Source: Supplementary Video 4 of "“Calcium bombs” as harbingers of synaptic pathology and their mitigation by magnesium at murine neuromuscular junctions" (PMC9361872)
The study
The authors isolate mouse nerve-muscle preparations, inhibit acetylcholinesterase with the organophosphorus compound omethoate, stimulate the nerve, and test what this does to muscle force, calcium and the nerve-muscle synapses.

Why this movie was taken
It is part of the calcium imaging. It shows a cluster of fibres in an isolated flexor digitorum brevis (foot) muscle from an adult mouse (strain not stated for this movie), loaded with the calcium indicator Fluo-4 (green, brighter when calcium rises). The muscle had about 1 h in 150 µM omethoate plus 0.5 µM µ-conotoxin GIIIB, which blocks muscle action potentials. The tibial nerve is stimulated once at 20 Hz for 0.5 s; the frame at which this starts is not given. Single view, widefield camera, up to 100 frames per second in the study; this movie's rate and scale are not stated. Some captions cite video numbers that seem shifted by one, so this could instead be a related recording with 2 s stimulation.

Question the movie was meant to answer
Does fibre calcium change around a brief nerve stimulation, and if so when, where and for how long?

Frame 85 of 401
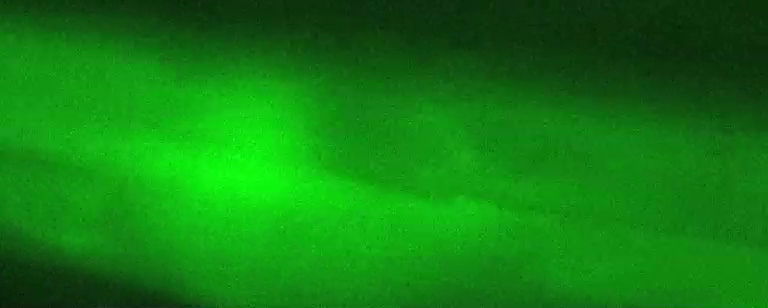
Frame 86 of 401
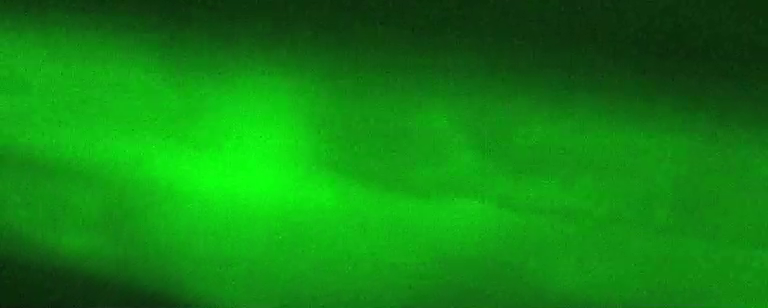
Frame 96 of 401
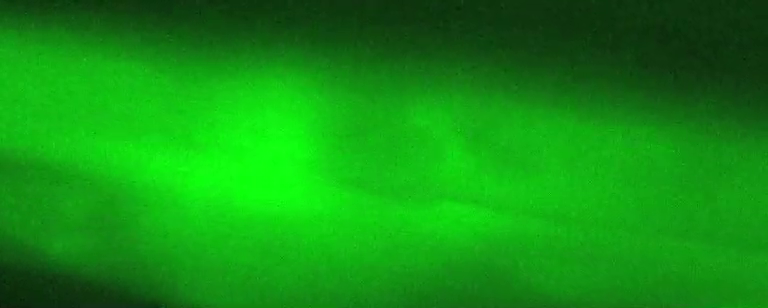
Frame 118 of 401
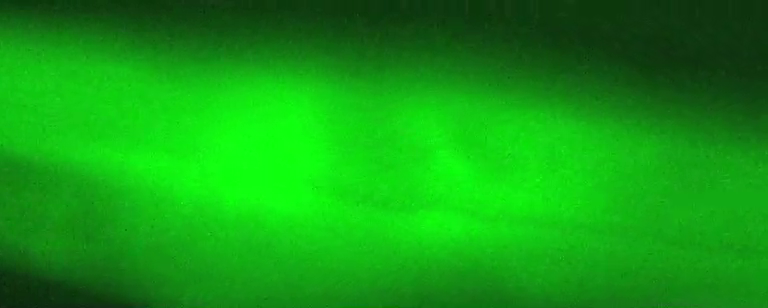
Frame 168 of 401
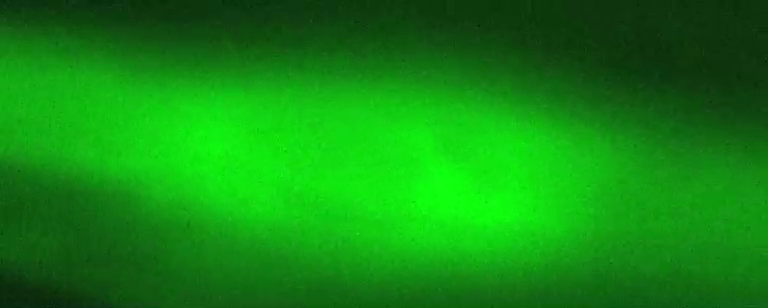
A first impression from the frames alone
A second calcium centre takes over as the first focus fades. Seen: the region around the streak gains through frame 118, is bright by frames 138 to 149, and is the brightest site by frame 168 while the first focus and both fibre ends fall. Established: each of these fibres normally has one endplate. Inference: it could be an endplate on an overlapping fibre, an extra endplate, a contracture node, or sustained store release. Similar brightening at a second place in another recording of this study is described as unexplained, so a recurrent phenomenon is possible.

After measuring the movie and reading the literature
A second calcium hotspot outlasts the first
In one mouse foot-muscle recording with the acetylcholine-clearing enzyme blocked, a second calcium hotspot about 30–40 µm from the first grows after nerve stimulation ends and outlasts it, but the movie cannot tell whether it is a second site on one fibre or simply the next fibre's own nerve contact.

What cannot be tested comes first. Assigning each hotspot to a fibre needs an endplate stain or depth, and calling it excess calcium needs a ratiometric dye; neither exists here. My indirect test for one fibre, a reduced step where calcium was already high, failed its control: at matched brightness the step is the same inside and outside the first focus. I therefore withdraw it as evidence.

The observation itself holds, for one event in one movie. After nerve stimulation (frames 25–50) the lower fibre and a focus on its border brighten first. At frames 84–85 the whole upper fibre brightens almost together. A region beside an oblique streak in that fibre then keeps climbing. The first focus peaks at frame 118, the fibre ends at 113 and 123, the streak at 163. At frame 240 the streak region stands 2.6 times above the right end, against 1.0 at rest. The peaks remain separate from frame 88 to 265. Clipping blurs the exact hand-over, not the order by frame 168. The streak texture can be followed from frame 30 to 384, and widening of the fibre is too small to explain the excess.

Ownership is a near-tie. Ordinary anatomy explains most: the streak would be the upper fibre's own endplate, and the first focus a neighbour's. The streak has its own small rise before the fibre-wide step (21 gray against 10 in the gap and 6 further right), and Fig 3A and Video 3 show one focus per fibre with neighbours close by. Against it, the first focus ends exactly at the upper fibre's edge, so two sites in one fibre remain possible.

The other movies add one fibre. The authors noted an unexplained second region in Video 7 and suggested a fibre drifting into view. Video 5, the same fibre earlier, also has two peaks, in 81 of 500 frames at median spacing 193 px; Video 7 has them in 214 of 551 at 191 px. The paper's own Fig 6D '2s' panel shows it, which conflicts with the statement that it was not seen before and makes accidental drift less likely, though a fixed overlapping fibre is still allowed. Timing differs: in Video 5 it fades during stimulation, in Video 7 it outlasts the first. Video 6 is equivocal.

The closest print is the source paper; Fig 5A shows this second site without comment. What is new is its measurement here and its presence in Video 5. Cause and mechanism are untested.

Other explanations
(1) Two release sites in the one upper fibre, the endplate (first focus) plus a slower site nearby (about 35%). For: the dome edge match; the step adds only 26–32 gray in the dome top (x 220–260) against 44–70 beside it, as if calcium or dye were already near maximum. Against: my matched-brightness check came out against using this. At equal starting brightness the step was the same inside and outside the dome (160–170: 45.5 inside, 49.6 left, 41.8 right; 190–200: 36.2 inside, 38.7 left), so display compression can explain most of it.
(2) Two parts of one endplate, or two endplates on one fibre (about 13%). For: both rise locally before the step. Against: 27–41 µm between centres with a dim gap; double endplates are unusual (established knowledge).
(3) Contracture thickening, drift or refocus alone (about 6%). Against: width changed 1.1–1.3x for a 2–2.6x excess, and the streak stays trackable. Contracture very likely contributes some.
(4) A third fibre entering focus (about 4%). Against: the same texture is tracked from frame 30.

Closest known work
PMC9361872 (source, opened): same preparation; second region acknowledged and unexplained in Video 7 only. Left as new: it is also measurable in Video 4, and in Video 5 before the Mg2+ change.
PMC9826304 (same group, donepezil; opened, keyword passages only): slow Fluo-4 decay at endplates and displacement problems; no second focus in the passages read.
PMC7495279 and PMC4362769: abstracts only. Other searches gave no closer case among the abstracts shown.

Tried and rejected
Same-fibre argument from the smaller step in the dome: weakened by the matched-brightness control. Saturation as sole cause: affects hand-over time only. Thickening alone: too small. Spliced or repeated frames: none found; frame 399 flashes the stimulus marker. NMF fibre separation: mixed fibres, unusable. Mg2+ dependence of the second site: Video 6 equivocal. Pseudocolour movies read through an approximate brightness proxy, so only peak positions and spacing are used.

